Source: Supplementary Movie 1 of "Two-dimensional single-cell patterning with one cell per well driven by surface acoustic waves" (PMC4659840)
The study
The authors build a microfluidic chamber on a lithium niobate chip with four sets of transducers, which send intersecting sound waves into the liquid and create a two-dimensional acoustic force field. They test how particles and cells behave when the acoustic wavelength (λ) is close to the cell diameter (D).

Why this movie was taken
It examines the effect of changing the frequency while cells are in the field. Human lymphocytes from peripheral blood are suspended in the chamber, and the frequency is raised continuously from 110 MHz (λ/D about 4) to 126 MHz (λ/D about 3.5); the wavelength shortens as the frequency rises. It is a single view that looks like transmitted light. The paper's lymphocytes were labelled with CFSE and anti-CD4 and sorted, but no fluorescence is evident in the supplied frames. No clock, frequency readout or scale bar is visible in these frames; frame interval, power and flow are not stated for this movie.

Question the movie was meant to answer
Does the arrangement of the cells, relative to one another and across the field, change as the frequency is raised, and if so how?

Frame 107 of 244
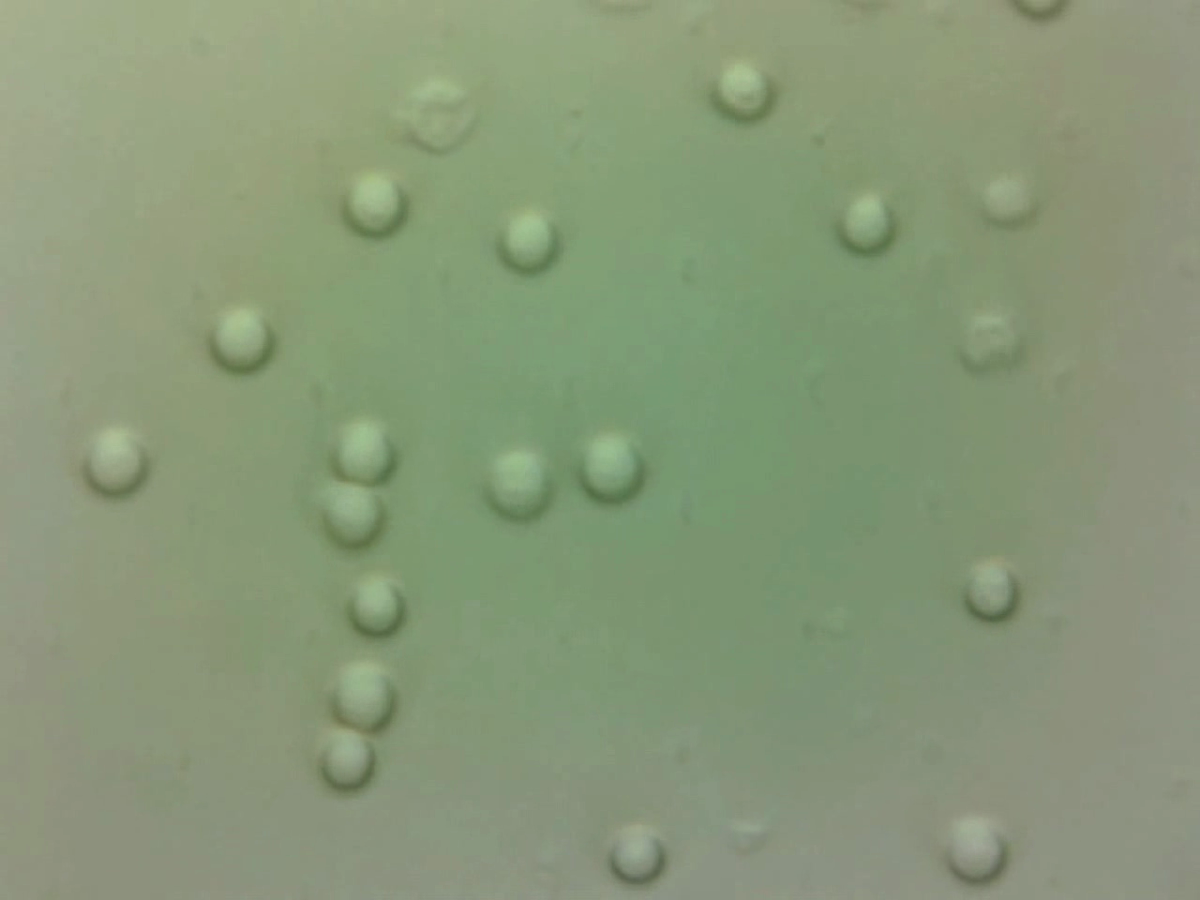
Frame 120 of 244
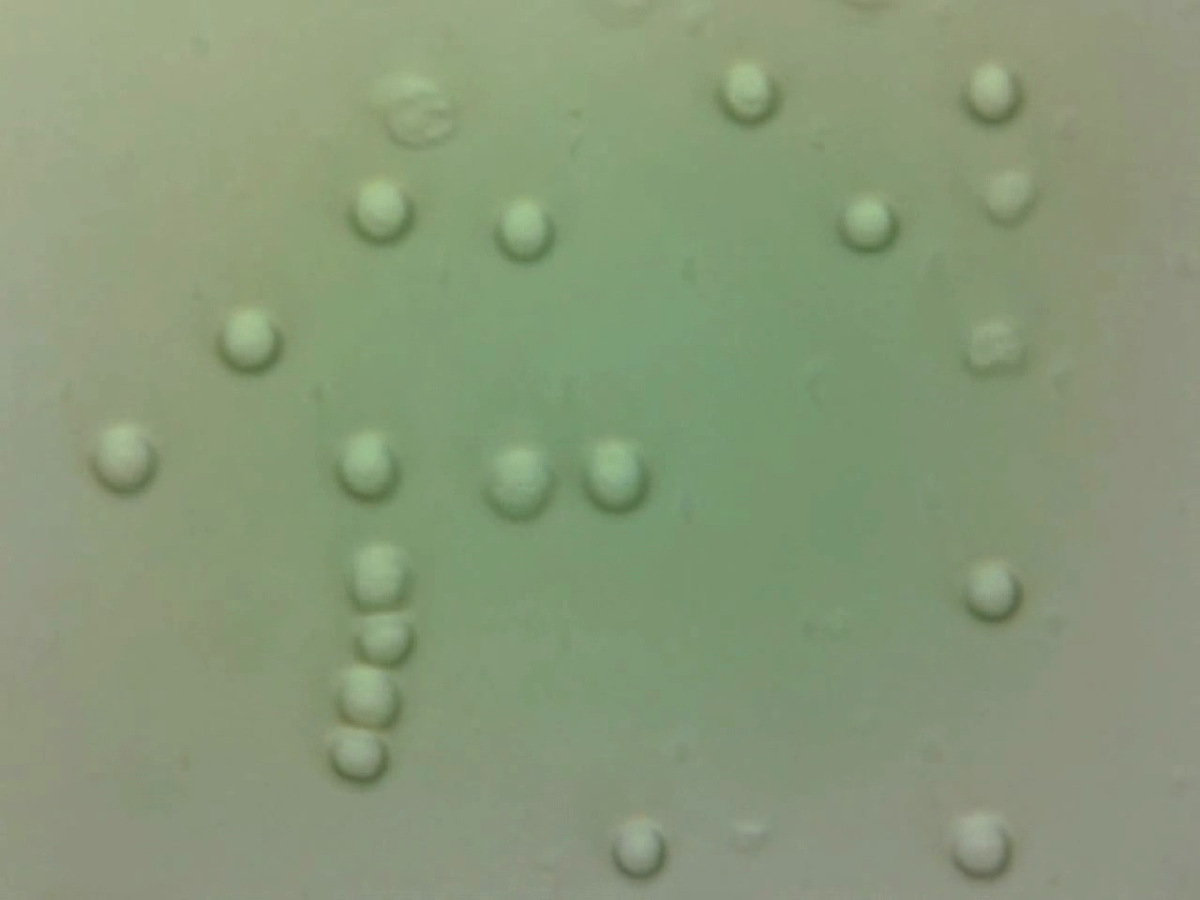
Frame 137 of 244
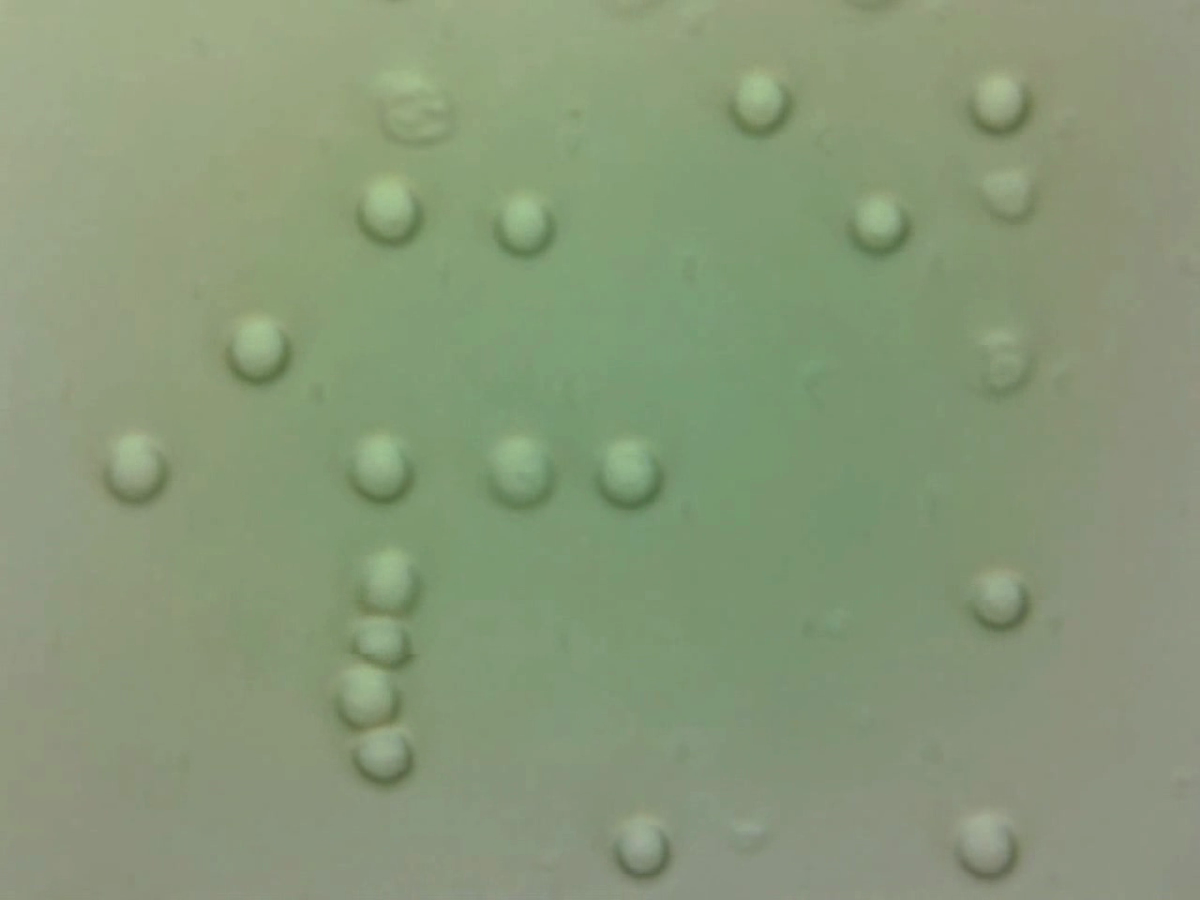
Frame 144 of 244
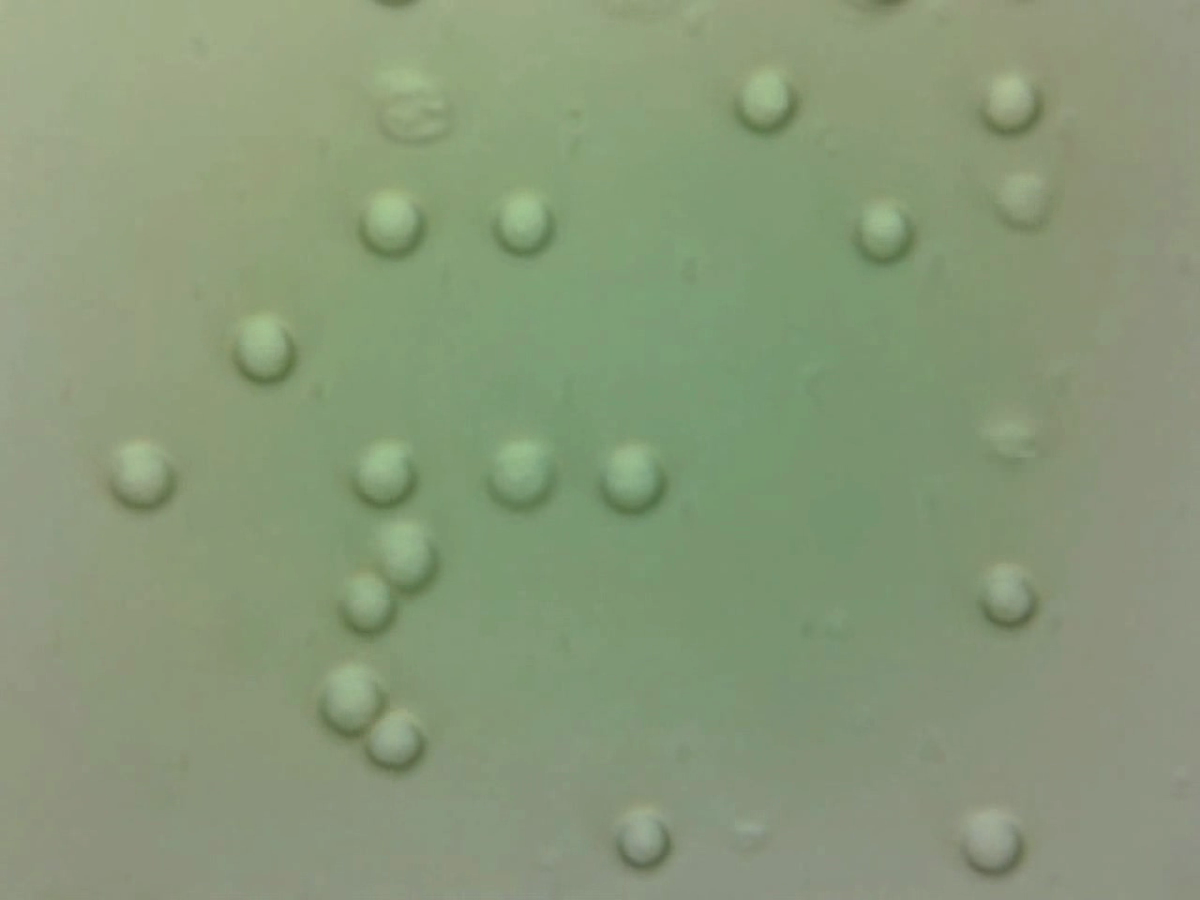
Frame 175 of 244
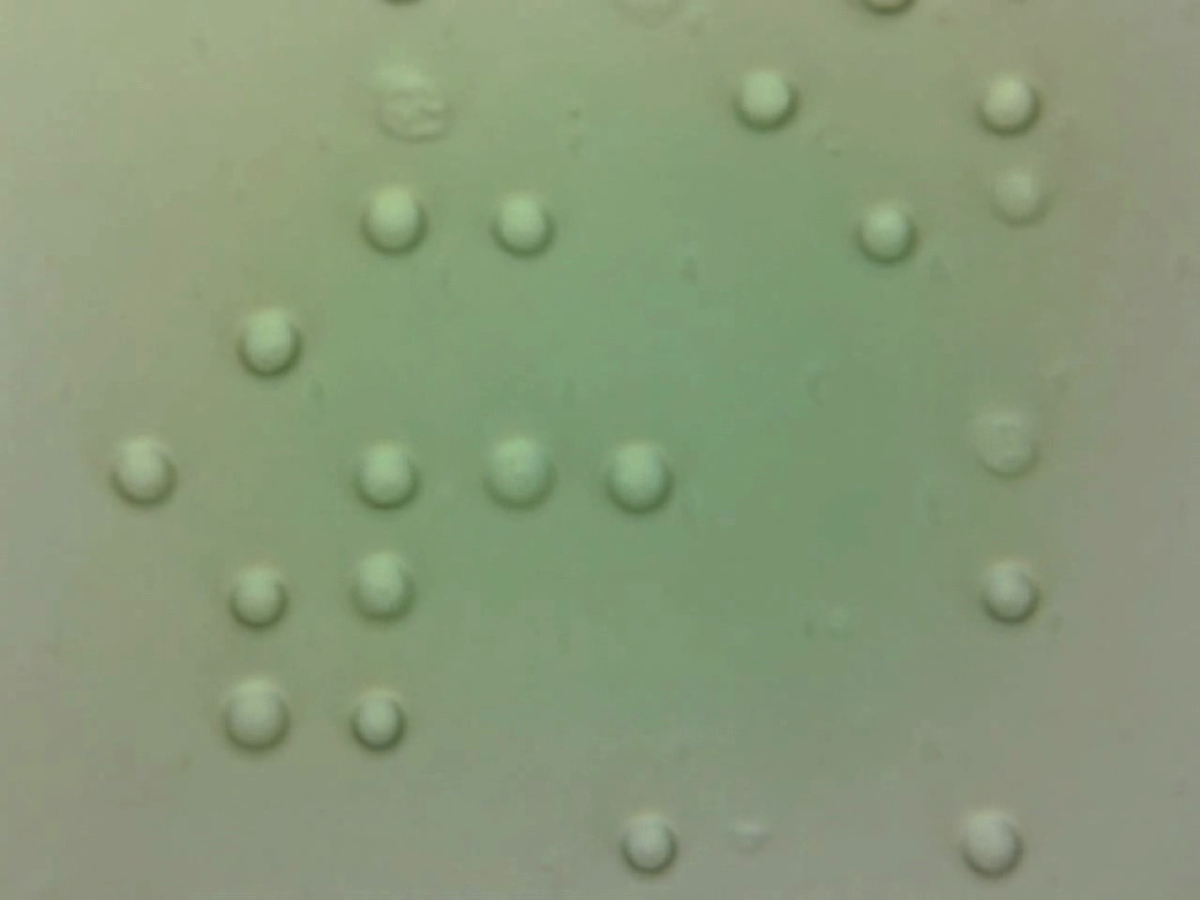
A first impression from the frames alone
Four stacked cells buckle as a unit, and both inner cells are expelled to the same side, giving a two-by-two block. Seen: the chain is nearly straight at frame 120 and becomes a slight zigzag by frame 137. By frame 144 it is a mirror-image chevron, with the two inner cells displaced to one side and the two outer cells to the other. At frames 145-152 the inner cell of each doublet jumps into the adjacent empty column, while the outer cells settle on the original column. My earlier notes treated this as two separate doublets failing. The mirror symmetry and shared exit side suggest a coupled four-body instability, like a compressed chain buckling, in which the two doublets crowd each other's inner members. The earlier straightening occurs while the field closes mainly along rows, and the buckling while it closes along columns, which fits sequential squeezing. The coupling is inferred from a single event; a sideways field bias could give the same exit side.

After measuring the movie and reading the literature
Stacked cells tilt oppositely, then split sideways
In one event in one movie, as a sound grid tightened, two stacked pairs of white blood cells tilted in opposite directions and both middle cells moved into the empty column on the left; the lower pair turned more than the grid's motion predicts, but whether the four cells buckled as one unit is untested.

Sound traps here form a square grid that shrinks as frequency rises. Did four stacked lymphocytes come apart as one buckling column, or as two overfilled traps? The decisive tests (repeat sweeps, isolated against stacked doublets, simulation) cannot be run on this file. There is one event in one swept movie, and none in the other two.

The sequence is real. A cell drops from the row above at frame 120, placing four cells in two wells of one column. Two of two doublets tilt, in opposite senses: they cross vertical near frame 127 and reach -32 and +40 degrees at 144. By 147 two of two inner cells occupy the left column. Single cells barely move at 144-145, so this is no splice, although many frames are duplicates.

'As a unit' came out badly. The inner cells were already 88 px apart at frame 142, before the final chevron and expulsion. Tilts oppose in level (r = -0.85) but not in frame-to-frame changes (r = -0.02). Compression between doublets was not shown: the estimated load has no determined sign, and the lower pair's own contact was near its maximum load before the stack existed.

Some neighbour influence remains plausible. The lower pair's rotation accelerates about thirteen-fold at frame 120. Predicted from nine single cells' motion, its tilt at frame 140 should be -1 degree; it was +24. The excess is 14 pre-contact SDs, but placebo cells also stray by up to 7.8 SDs, so this is support, not proof. Several singles change sideways drift at about the same time, leaving a field change as a live rival.

Three of three other separations went along the column rather than sideways. They are weak controls: one pair had a third cell within 74 px, and another is faint and out of focus. Sequential squeezing is supported: row-direction spacing had nearly stopped shrinking by about frame 110, column spacing by about 147. A shared leftward offset does not explain the exit side, because the upper pair sat right of its node.

My reading, inferred: two overcrowded wells each rotate and split, with a neighbour affecting at least the lower one. The source paper states the two-cells-per-half-wavelength limit and says clusters self-segregate during a ramp, so the outcome is known. What is left is the path of one stack; its cause and generality are untested. Overcrowded colloids moving by coordinated exchange are a cousin (PMC10575966).

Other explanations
1. Compressive buckling of four cells as one unit (first reader), about 15%. For: mirror tilts, rate break at contact, shared exit side. Against: contact lost by 142, increments uncorrelated, inter-doublet load sign undetermined, n = 1.

2. Two doublets failing independently at a field threshold, about 20%. For: lower contact load near maximum before the stack; uncorrelated increments; lower pair was straightening before the stack, in parallel with pair 8-12 (level r = 0.90, but increments only r = 0.17, p = 0.15); concurrent x-drift changes. Against: tilt excess beyond singles' motion. The three other separations I counted went along the column: cell 14 from the trio by about frame 60, the faint right-hand pair at 105, cell 12 from pair 8-12 at 120. That is 3 of 3 against 2 of 2 sideways, too few and not independent. They are poor controls: 12 lay only 69-74 px from 14 from frame 115, and the right pair is faint and out of focus.

3. Leftward bias setting exit side; compatible with all above. For: 2 of 2 exits left; lattice origin drifts right 330 to 392 px. Against: the upper pair sat about 7 px RIGHT of its node at 142-144, and its exiting cell was the nearer to the node. The departing lower cell may have drawn the upper one (untested).

4. Splice or dropped frames: rejected for 144-145, but duplicates and unknown frame interval limit timing.

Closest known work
PMC4659840 (source; opened) is nearest: same movie, same general outcome (clusters separate as wavelength falls), same steric limit. Left as new: only the path by which one four-cell stack came apart.

PMC10575966 (opened, keyword passages only): overcrowded colloids in a rotating optical potential move by coordinated particle exchange when particles outnumber wells. Same: overfilled wells with collective hops. Differs: optical and rotating, propagating waves; no frequency sweep of acoustic wells.

PMC7074662 (search abstract only): secondary acoustic force on cells, 2 MHz. PMC6680761 (search abstract only): computed secondary force between spheres. Neither abstract reports splitting of stacked doublets.

Searches on chain buckling, zigzag and doublet orientation found no direct match; they cover openly licensed titles and abstracts only.

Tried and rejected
Splice at 144-145: rejected. Correlated tilt increments: not found. Contact-load estimate: the two sums disagree in sign for the middle contact. Pitch-only, lattice, and single-cell-motion accounts of the lower tilt: all fall short after frame 120, but placebo cells also leave their predictions (up to 7.8 SD) and show weaker breaks (improvement ratio up to 5.9, against 9.6 for the tilt). Uniform leftward displacement of both doublets: not found. My earlier use of pair 8-12 as an isolated control: withdrawn for its last frames, because cell 14 lay 69-74 px away from frame 115. Automated pair search in Movie 2: repeated detections of one persistent pair and split detections of single cells, so judged by eye.

